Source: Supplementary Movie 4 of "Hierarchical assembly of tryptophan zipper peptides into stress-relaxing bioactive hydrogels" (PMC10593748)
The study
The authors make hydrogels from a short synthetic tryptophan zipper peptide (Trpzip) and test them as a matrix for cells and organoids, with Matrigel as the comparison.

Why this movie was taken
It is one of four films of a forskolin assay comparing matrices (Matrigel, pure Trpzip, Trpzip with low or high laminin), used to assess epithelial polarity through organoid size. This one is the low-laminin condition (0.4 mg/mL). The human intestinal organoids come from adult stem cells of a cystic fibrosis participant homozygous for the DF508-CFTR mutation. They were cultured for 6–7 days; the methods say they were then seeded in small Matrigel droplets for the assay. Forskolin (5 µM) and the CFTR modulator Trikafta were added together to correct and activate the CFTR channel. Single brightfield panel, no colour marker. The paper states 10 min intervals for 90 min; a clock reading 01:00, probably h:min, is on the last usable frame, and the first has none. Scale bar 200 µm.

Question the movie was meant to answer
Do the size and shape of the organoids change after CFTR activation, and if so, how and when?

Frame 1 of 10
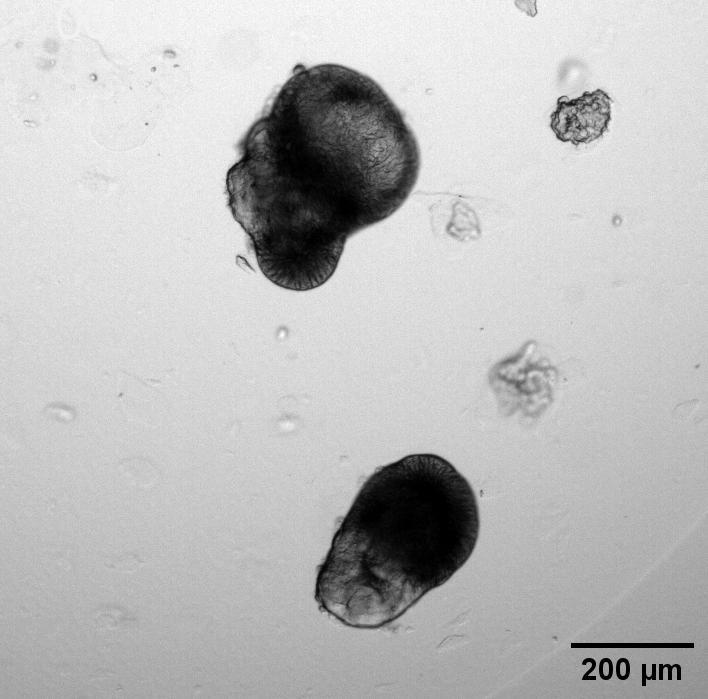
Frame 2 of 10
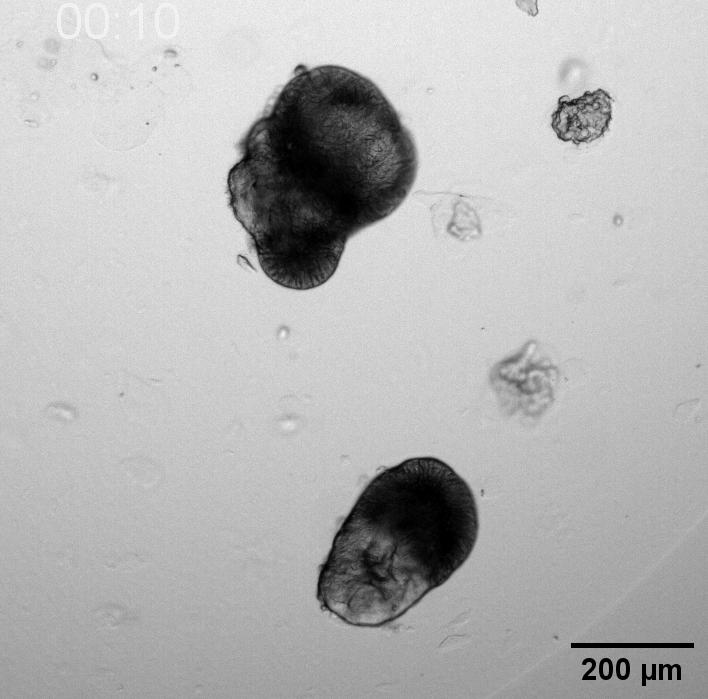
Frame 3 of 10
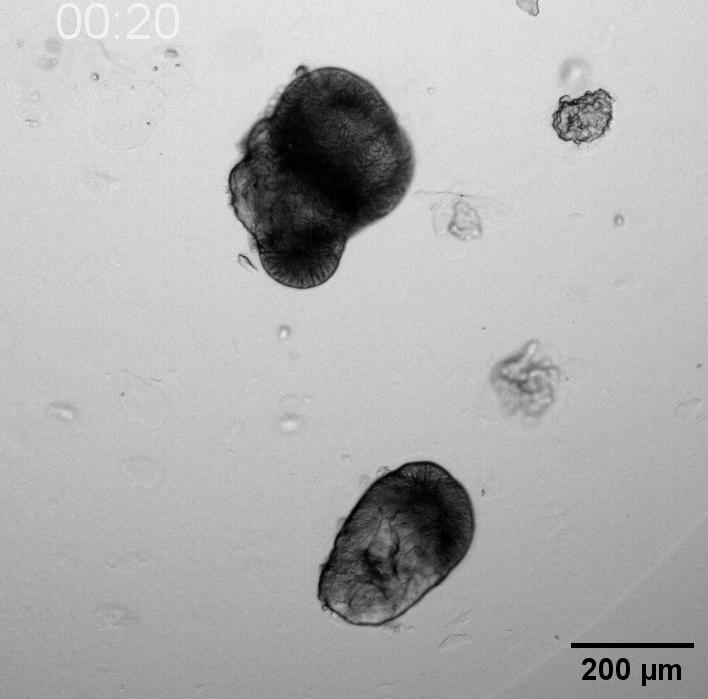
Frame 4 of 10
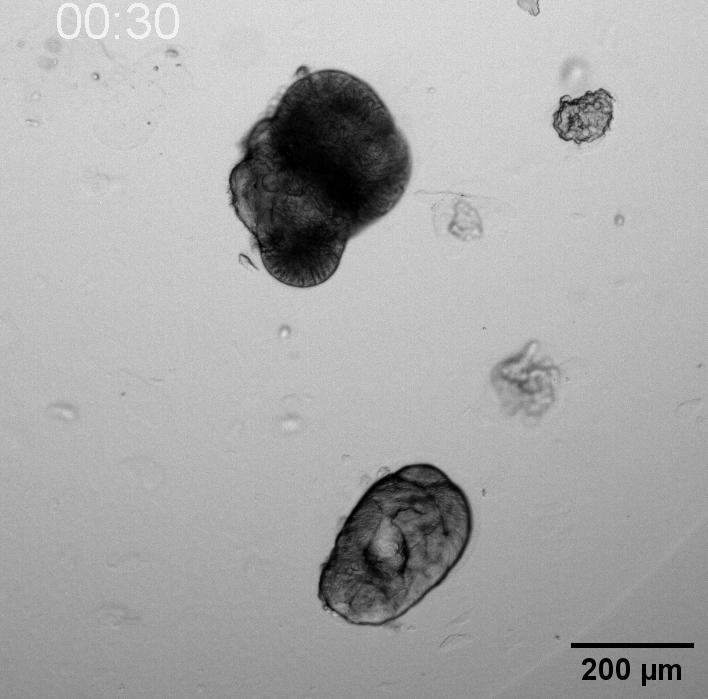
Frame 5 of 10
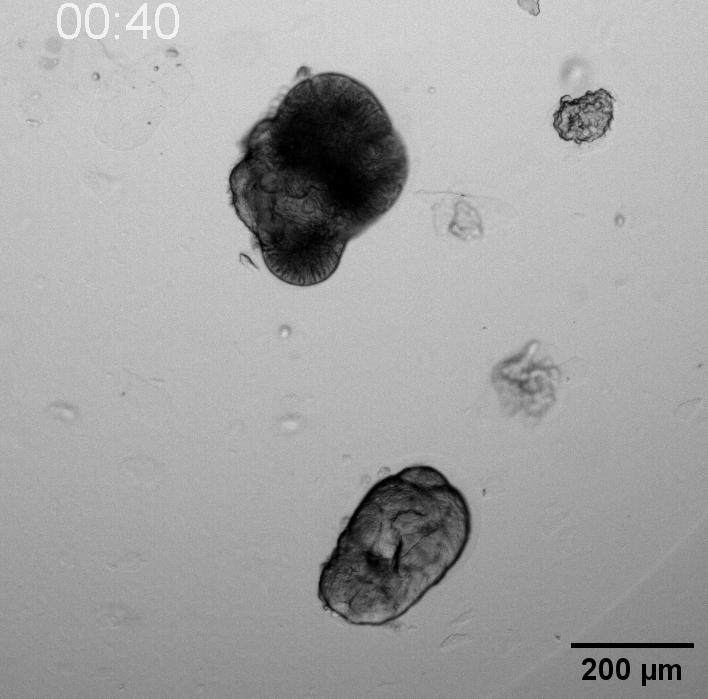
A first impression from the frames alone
Drug-treated organoids shrink from the first interval instead of swelling. Both epithelial sacs lose projected area from 10 min. By 60 min each has lost about 16-17% (note measurements), while a nearby fragment keeps its size. Forskolin with CFTR rescue is expected to swell apical-in organoids, and the matched Matrigel films swelled within 10 min. Outward secretion by an apical-out or mixed epithelium would fit the shrinkage, but so would absorption, leak, contraction or hyperosmotic water loss. The early start means the sacs lose volume actively rather than simply failing to respond. Only two organoids are visible, and there is no untreated or inhibited control.

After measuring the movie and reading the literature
Drug-treated gut organoids shrink instead of swelling
Both large cystic fibrosis gut organoids in this film, grown in a peptide gel with little laminin, lost 16-23% of their outline area over 90 minutes of drug treatment instead of swelling; the paper's own plot and reviewer file already report such shrinkage, and no test here shows that the drug caused it.

The tests that would name the cause are missing: no vehicle or CFTR-inhibitor film, no volume stacks and no polarity stain exist for these organoids. What follows is about outline area.

Intestinal organoids with the apical side inwards swell when CFTR opens, as chloride and water enter a closed lumen. In this low-laminin film 2 of 2 large organoids instead shrink from the first interval: the upper almost linearly to -23% at 90 min, the lower to -16%, levelling at about 50 min. The reader's 60 min numbers are right. A sharp fragment stays within 0.3%. Two pieces of faint debris, here and in Movie 3, seemed to shrink by up to 17% and 10% in the masks, but a threshold-free fit shows them unchanged within 1%. That fit failed on the two organoids themselves because their texture changes, so their numbers rest on outlines that agree at three thresholds.

In pure Trpzip 2 of 2 large organoids also shrink, to 0.91 and 0.84. In Matrigel 6 of 6 tracked organoids end larger, and in high laminin 2 of 3; the third shrank by 6-8%. Two of the Matrigel organoids lost area again late.

Loss is largest on the dome of the upper organoid and the dark lobe of the lower. The dome darkens until 40 min and then partly clears; the lower lobe clears within 30 min. One inner vesicle grows from 15.5 to 21.2 um radius between 60 and 90 min; a second could not be measured.

I infer, at about 45%, outward or misdirected secretion emptying a lumen. Forskolin does reduce the volume of apical-out pancreatic organoids, and a CFTR inhibitor abolishes this. Against it, untreated low-laminin organoids in Fig 5j overlap the treated ones, Trikafta makes little difference in Trpzip or suspension in Supplementary Fig 23, and the darkening reverses while area keeps falling. Drug-independent deflation is the main rival. An early start does not show active transport, so the reader's last inference is unsupported.

The finding is in the source. These organoids are pictured in Fig 5i, the negative mean is plotted in Fig 5j and again in Rebuttal Fig 6, and the review file says 'no change or shrinkage'; the final text says only no swelling. What is left as new is a time course from two organoids and one growing vesicle, which is minor. Vehicle and CFTRinh-172 films with confocal volume and ezrin/ZO-1 staining would decide the cause.

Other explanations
(1) Drug-independent deflation or relaxation after transfer to Matrigel droplets, warming or Calcein loading, about 30%. For: untreated low-laminin mean slightly below zero with wide spread. Against: treated mean is lower by eye; Matrigel-grown organoids swell after the same handling. Test missing: untreated film.
(2) Contraction, compaction or Matrigel-driven rearrangement towards basal-out, about 12%. For: one-sided loss, loss of dark striated texture. Untested: no myosin inhibitor, polarity stain or volume.
(3) Leak, rupture or damaged lobe, about 10%. For: lower dark lobe clears in 30 min; a reviewer called such dark masses dying; Supplementary Fig 17b shows some dead cells in low laminin. Against: the lower organoid is Calcein-bright throughout at 90 min and keeps a smooth outline.
(4) Osmotic loss from evaporation, about 2%: other films swell, but there is no well-specific control.
(5) Segmentation, drift, focus or brightness artefact, about 1%: sharp fragment stable; threshold-free fit confirms the method in Movie 3 but failed on the Movie 4 organoids.

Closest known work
Nearest opened besides the source: PMC10307727 (assay section read): apical-out human pancreatic ductal organoids lose volume with forskolin, abolished by CFTRinh-172. Same direction and proposed cause; differs in tissue, wild-type CFTR, suspension culture and having the inhibitor control. Source PMC10593748 (passages, Fig 5, supplements, review file opened): the same two organoids pictured; shrinkage plotted and stated in review. Left as new: only the 10 min time course and the internal changes in one film. PMC6391775 (opened by keyword): apical-out enteroids; returned passages show no forskolin or CFTR assay. PMC9889654 (opened by keyword): only a CFTR reference returned. PMC12927536 (search entry only): laminin-peptide gel sets intestinal organoid polarity.

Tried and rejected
Drift, dimming and threshold artefact: rejected, after finding that faint debris masks did shrink falsely and rechecking with a threshold-free fit. That fit failed on both Movie 4 organoids. Uniform shrinkage: rejected. 'Active' loss from early start: not accepted, since passive deflation can start at once. My earlier claim that Movie 3's lobe loses its pale core: narrowed, the value returns by 90 min. Circle fit before 60 min failed and the second vesicle could not be measured. A script failed on syntax. Eight literature searches gave one direct match.

